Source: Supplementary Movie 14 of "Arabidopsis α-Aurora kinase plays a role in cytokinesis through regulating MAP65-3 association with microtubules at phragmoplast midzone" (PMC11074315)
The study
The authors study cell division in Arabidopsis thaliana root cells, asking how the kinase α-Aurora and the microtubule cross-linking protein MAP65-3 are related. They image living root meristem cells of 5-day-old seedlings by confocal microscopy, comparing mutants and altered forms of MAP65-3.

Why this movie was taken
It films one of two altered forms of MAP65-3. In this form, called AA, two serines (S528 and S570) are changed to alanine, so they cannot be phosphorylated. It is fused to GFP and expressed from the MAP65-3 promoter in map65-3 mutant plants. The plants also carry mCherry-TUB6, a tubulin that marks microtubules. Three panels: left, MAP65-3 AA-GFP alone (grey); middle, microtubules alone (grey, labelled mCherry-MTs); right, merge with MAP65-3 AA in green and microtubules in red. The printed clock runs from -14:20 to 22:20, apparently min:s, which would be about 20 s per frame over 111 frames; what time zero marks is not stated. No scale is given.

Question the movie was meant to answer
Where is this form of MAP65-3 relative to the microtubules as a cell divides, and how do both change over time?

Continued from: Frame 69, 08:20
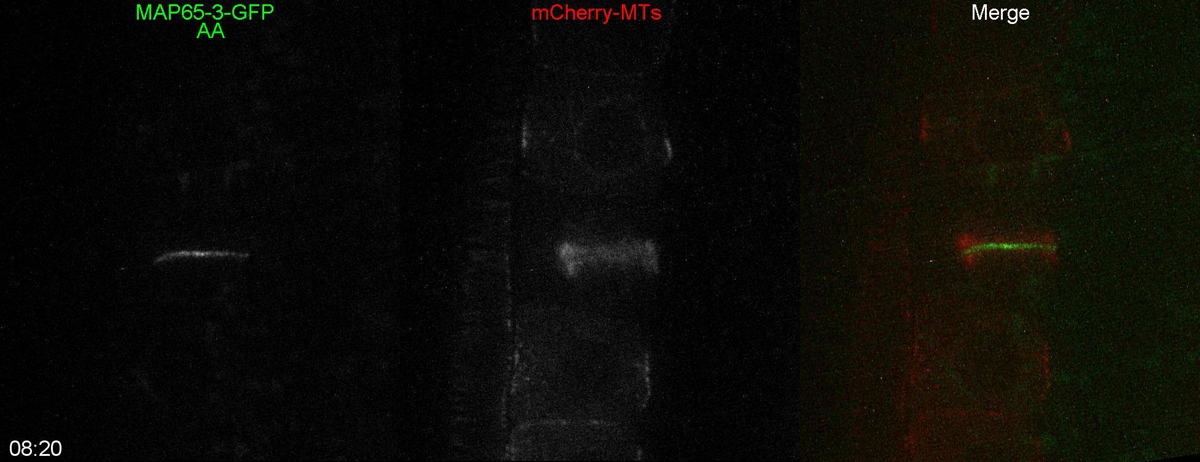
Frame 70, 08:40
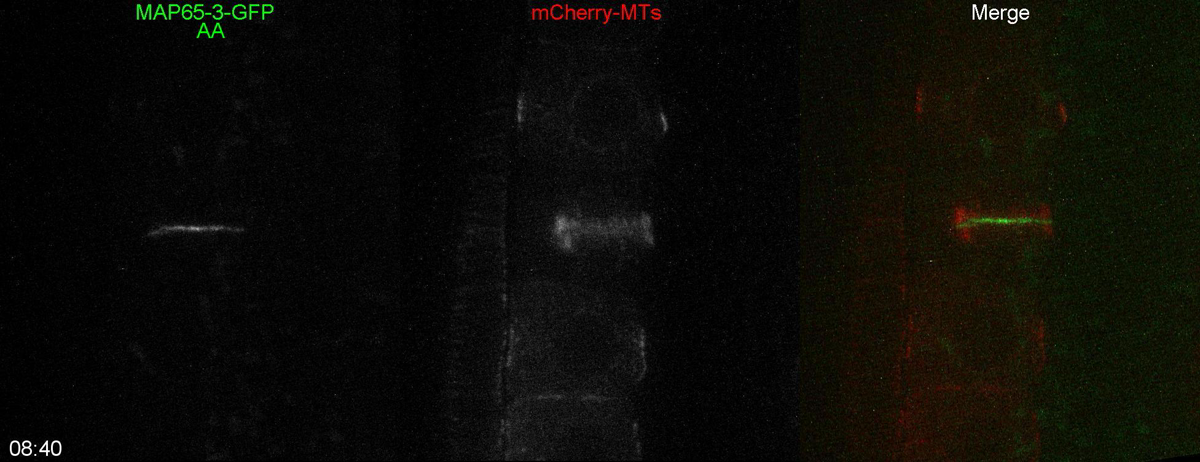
The phragmoplast has hardly changed in these 20 seconds. Tubulin keeps the same width and flared edges, and the thin middle still carries weak signal, so the centre has not cleared into a ring. Expansion and central microtubule loss are therefore both slow at this stage, and no step in either can be resolved over one frame.

The one small difference is in the midline. MAP65-3 AA is straighter, and its tip toward the open cytoplasm bends less toward the cell below than at 08:20. The bend described earlier as progressive is thus at least partly reversible, which would fit a still flexible midzone and presumed cell plate rather than a lasting change of course. The AA form remains continuous and brightest in the middle, so its retention where microtubules are sparse persists.

The neighbouring cells move by the same amount as the phragmoplast, so its displacement again reflects movement of the whole root.

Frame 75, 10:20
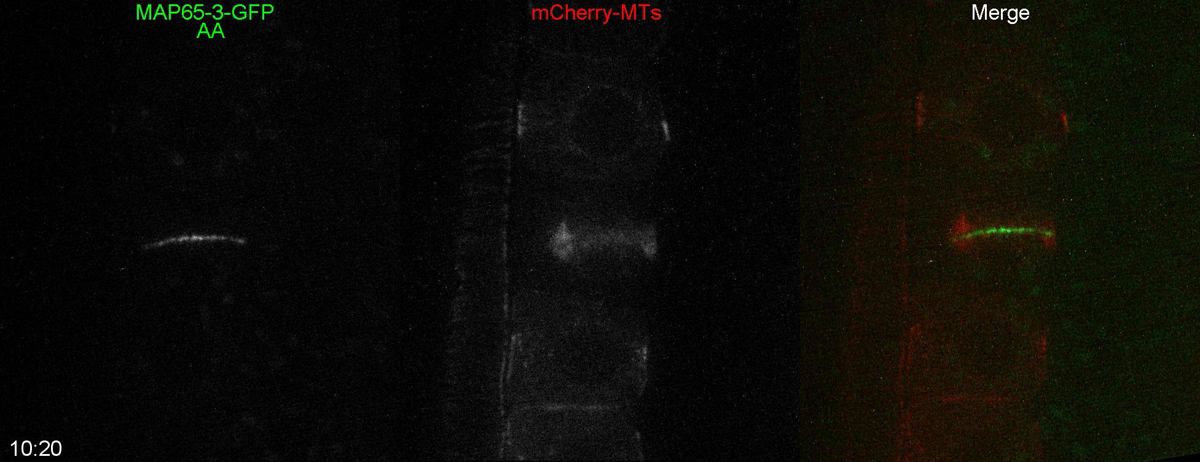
The phragmoplast has resumed slow growth toward the open cytoplasm, while its midzone bends into a deepening arc. The tubulin array and the MAP65-3 AA line each lengthen by a little under a tenth. Tubulin in the middle grows fainter and more diffuse but does not disappear, so central microtubules are probably still being lost without a ring having opened. By 10:20 the dense leading edge has become a wedge pointing toward the far side wall, and the AA tip reaches close to its outer limit, so cross-linker and new microtubules now advance nearly together.

The bow builds steadily from about 09:20, with both ends turning toward the cell below, and is now deeper than the bend that partly straightened at 08:40. The leading edge may be steering toward its cortical site, or reforming nuclei may be pressing unevenly on a flexible plate, but neither is labelled.

MAP65-3 AA looks more beaded yet remains brightest centrally, so its retention where microtubules are sparse continues.

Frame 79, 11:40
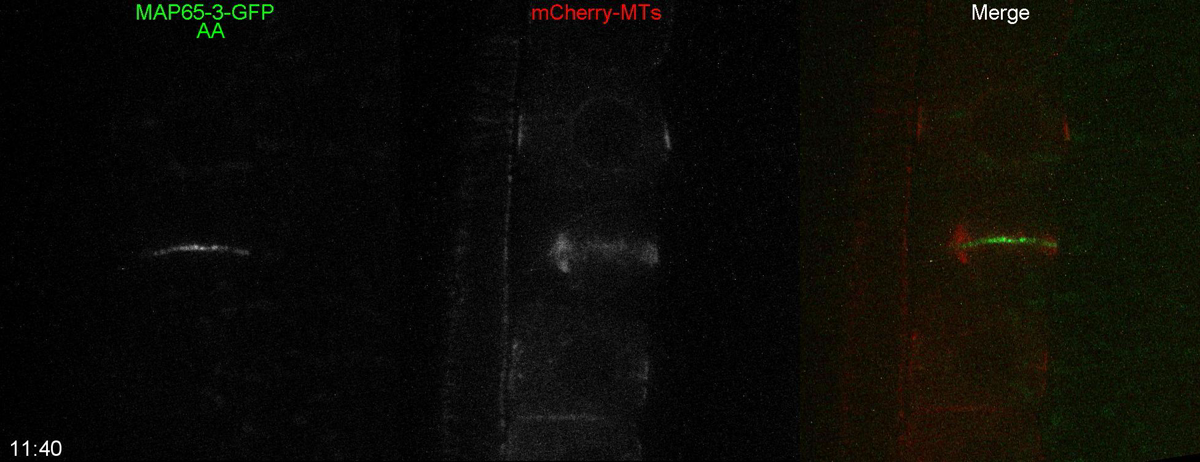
The phragmoplast has paused its expansion and is remodelling its edges. Allowing for root drift, neither the tubulin array nor the MAP65-3 AA line clearly lengthens, and the leading edge still has open cytoplasm ahead. The edge at the nearer side wall loses its flare, gradually from about 11:00, and is a compact block by 11:40. Its microtubules are probably shortening from their distal ends, as might follow arrival at the cortex, though contact cannot be confirmed without a membrane marker. The leading edge thins from a dense wedge into a chevron, so microtubules there are probably being lost or rearranged about as fast as they form.

MAP65-3 AA stays bowed and beaded, brightest over the middle, where tubulin remains weak but present. The AA form therefore still persists where microtubules are sparse.

In the cell above, tubulin outlines the nucleus more clearly again between steady cortical patches; approaching prophase is possible, but this outline has faded before.

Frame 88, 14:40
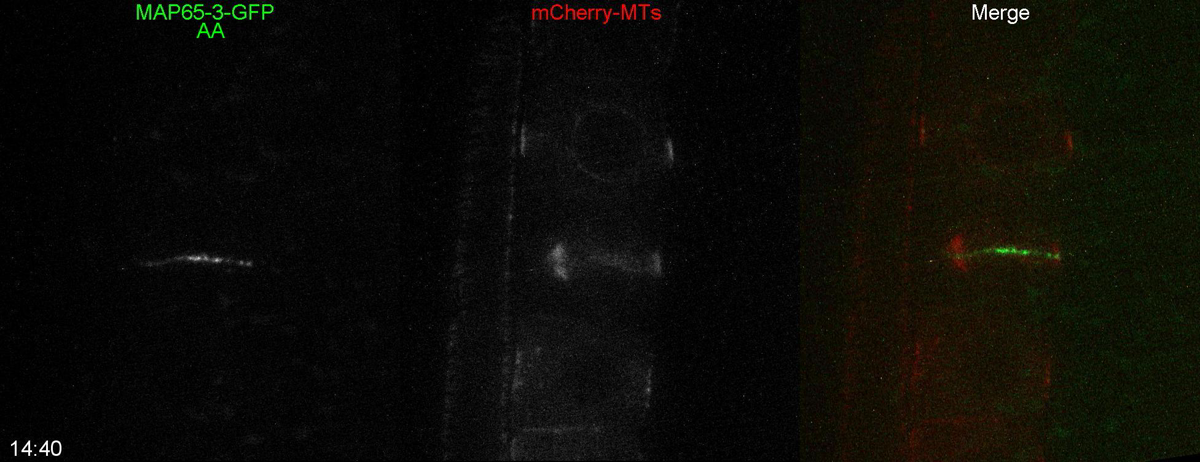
The phragmoplast is moving closer to a ring, losing central microtubules faster than it expands. Tubulin in the middle fades gradually to a thin haze, by roughly a quarter over these three minutes, and from about 13:00 a weak zone opens just behind the leading edge, which by 14:40 is a compact pair of wings flanking the midline. The opposite edge stays a short block. Allowing for root drift, the leading edge advances only slightly while its inner side retreats more, so microtubule loss there at least matches new assembly outside.

MAP65-3 AA extends a faint tip further through the leading edge but stays brightest centrally, where tubulin is sparse. From about 13:00 the line breaks more clearly into beads, with weak stretches toward both ends, as if overlaps survive only in clusters. Uneven release of the AA form, or weak signal, could explain this.

In the cell above, the nuclear outline stays clear for these three minutes and the cortical patch at one side looks shorter, which strengthens the case for a narrowing preprophase band and approaching prophase.

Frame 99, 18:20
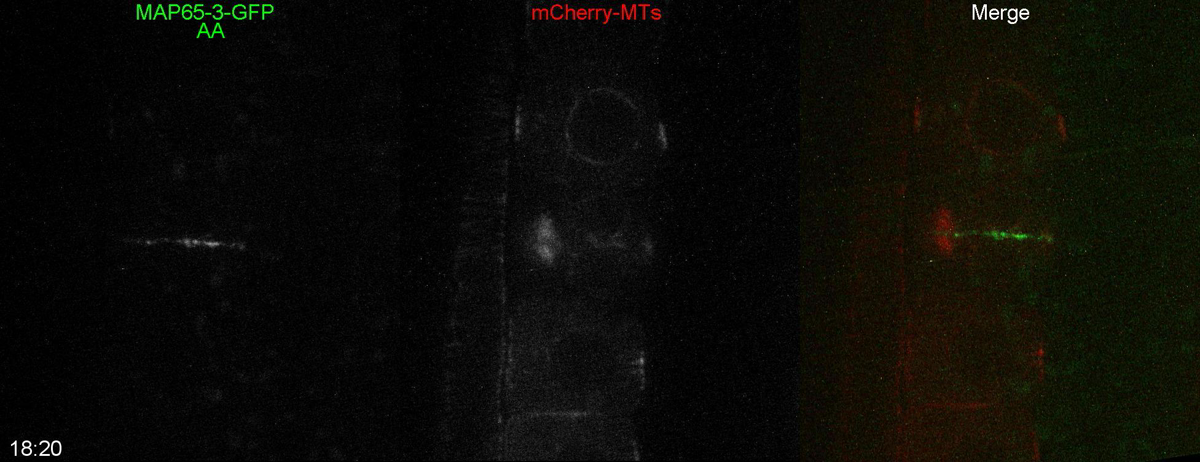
The phragmoplast has become strongly lopsided: its leading edge still builds microtubules while older regions lose them. By 18:20 that edge is a pair of rounded lobes, about a quarter to a third longer along the division axis than at 14:40, and it holds more tubulin. Allowing for root drift, it has crossed about a fifth of the gap left before the far side wall, which it has not reached. The weak zone behind it widens into a nearly tubulin-free gap, and the edge at the nearer wall fades, probably disassembling after arriving at the cortex. Weak central tubulin remains, so clearing is uneven.

MAP65-3 AA spans this gap as faint beads and stays brightest centrally. In the tubulin-rich lobes it is weak, strongest near their inner side and fading before their outer limit, so it follows the advancing microtubules only poorly. It may hold central overlaps too sparse to detect, or be retained at the cell plate. The midzone's bow gradually flattens over these minutes.

In the cell above, perinuclear tubulin strengthens into a clear, closed ring, supporting approaching prophase, but the cortical patch that looked shorter at 14:40 is not clearly so now.

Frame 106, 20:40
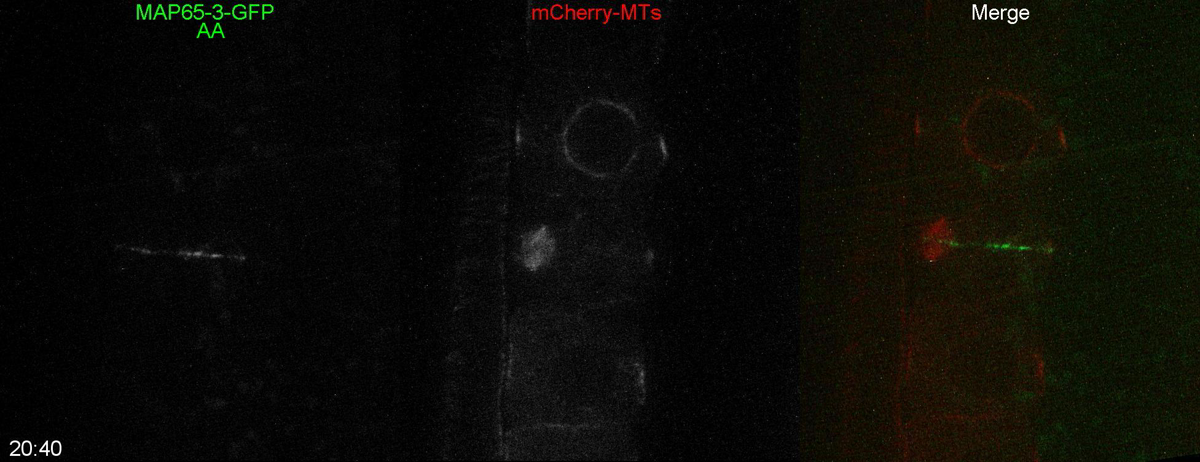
The phragmoplast has now largely cleared its centre, so in this section most of its microtubules lie at the one leading edge. Central tubulin fades gradually and is near background by about 20:00, leaving a small spot at the nearer wall. The leading edge creeps outward, closing about a third of the remaining gap to the far wall, and its paired lobes become broader and more tilted while gaining tubulin. New microtubules there are probably still being added outward while older ones are lost behind.

MAP65-3 AA still forms a beaded line across the cleared region, brightest where tubulin is now barely detectable, and only weakly enters the inner part of the lobes. Its retention on the cell plate, or on very sparse overlaps, is therefore more plausible. In this study's film of unmodified MAP65-3, the protein instead leaves the centre together with tubulin and concentrates at the leading edge, so this retention looks abnormal, with one cell of each kind compared. The bow has gone, and the whole line tilts slightly, its outer end toward the cell above.

In the cell above, the perinuclear tubulin ring brightens further between persistent cortical patches, strengthening the case for approaching prophase; clear polar caps have not appeared, and the AA form is not detectable on this ring.

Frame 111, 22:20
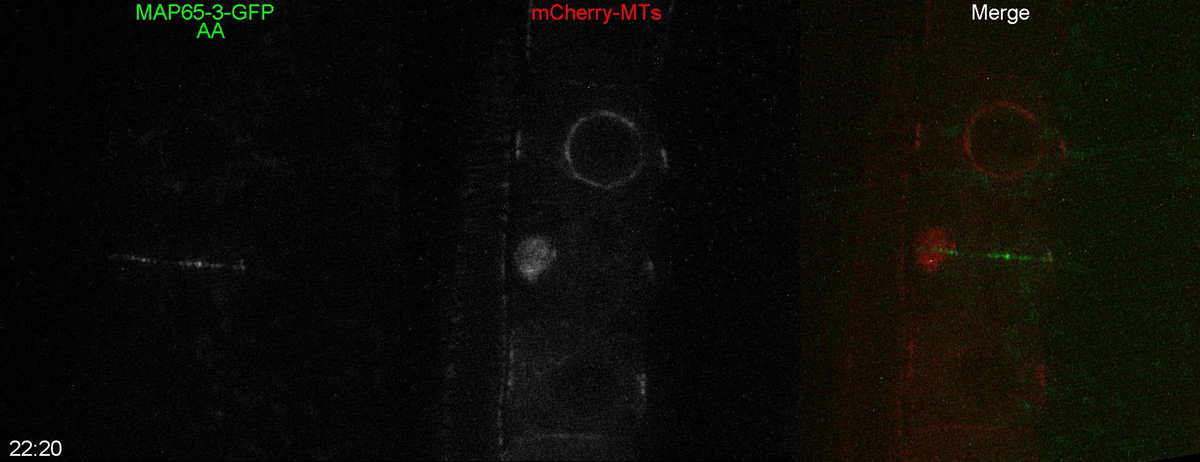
The phragmoplast persists as a compact mass at its leading edge, still short of clearly completing contact with the far wall. The tilted paired lobes merge into one rounder mass by about 21:20 and then hold that form. Allowing for root drift, its outer side closes about a quarter of the remaining gap, at about the pace of the previous two minutes, while its inner side no longer retreats and its tubulin does not decline. Microtubule assembly there therefore still at least matches loss, so the array is advancing, not dismantling. The tubulin spot at the nearer wall is very faint, consistent with disassembly almost finished on that side.

MAP65-3 AA enters the inner part of this mass as a weak line and fades toward its outer side, so the leading microtubules carry the least of it; too little free protein, or weak signal, could explain this. Across the cleared region it is still beaded and brightest centrally, though the bright stretch now looks patchier and dimmer, perhaps from slow release or fading GFP. Its retention therefore outlasts detectable central microtubules to the end of the movie, where cytokinesis is incomplete.

In the cell above, the perinuclear tubulin ring stays strong between cortical patches, without polar caps or spindle formation; approach to prophase remains an inference.

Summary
A plant cell divides by turning a spindle into a phragmoplast, whose antiparallel microtubules, cross-linked by MAP65-3, guide vesicles to the cell plate. Here, a root cell starts with a perinuclear tubulin shell (-14:20), which fills in as a prometaphase array by -12:20, becomes bipolar by -09:20 and forms a barrel, probably metaphase, by -05:00. During probable anaphase the spindle lengthens (-04:20 to -01:40) while MAP65-3 AA builds up as stripes, then gathers between -02:00 and -00:20 into a sharp equatorial line, and microtubules consolidate around it by 00:20. The phragmoplast then widens as a solid disc (03:00 to 04:40) and thins in its older middle from about 05:20. Growth becomes lopsided: the edge at the nearer wall fades while the other creeps onward and gains tubulin. Central tubulin nears background by about 20:00. At 22:20 a compact, still advancing mass lies near the far wall, and cytokinesis is not visibly complete. MAP65-3 AA still spans the cleared region as a beaded line.

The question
The movie answers this clearly for where the AA form lies. MAP65-3 AA is undetectable on the perinuclear shell (-14:20), faint on the spindle (-05:00), then confined to the midline of the microtubules (00:00). It lengthens with the expanding phragmoplast (03:00, 06:00) but does not follow tubulin loss: it stays brightest centrally at 10:20 and persists there at 22:20, while remaining weak in the tubulin-rich leading edge. Phosphorylation at S528 and S570 is thus not required for midline binding or expansion. The study's companion films give the comparison. Unmodified MAP65-3 also shows faint spindle signal and then a midline, but it leaves the centre as tubulin does: once central tubulin is about 0.4 of that at the edge, the unmodified protein is also about 0.4, the AA form still about 2.3. In α-Aurora mutant cells (aur1 aur2), unmodified MAP65-3 stays central at that stage too, also about 2.3. This fits α-Aurora phosphorylation releasing MAP65-3 from the centre so that it can move to the leading edge, but it rests on one cell per film and does not show phosphorylation directly.

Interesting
First, MAP65-3 AA outlasts detectable central microtubules and becomes beaded, while the leading microtubules carry little of it. It may hold sparse overlaps or attach to the cell plate. I am confident of the persistence and of its contrast with the unmodified film, not of the cause. In the aur1 aur2 film the protein does eventually leave the centre, so release may be delayed, not abolished; follow AA cells longer with a plate marker such as FM4-64, depolymerise microtubules late, and measure turnover by photobleaching.

Second, expansion is lopsided: the off-centre phragmoplast probably reaches one wall early, and that edge disassembles while the other continues for over ten minutes. The unmodified film ends lopsided too, and attachment in Arabidopsis roots is known not to be synchronous around the plate (PMC10355833), so this need not come from the AA form. Cortical contact may trigger local disassembly. The asymmetry is clear, contact is not; one optical section may also mislead. Image in three dimensions with plasma membrane and division-site markers.

Third, the midline bows from about 09:20, then flattens from about 15:00 and is straight by 20:00. The plate may be flexible and later straighten through tension or stiffening, or nuclei may push it. I am fairly sure of the bending, unsure of its cause. Track nuclei and plate together, and perturb callose deposition or actin.

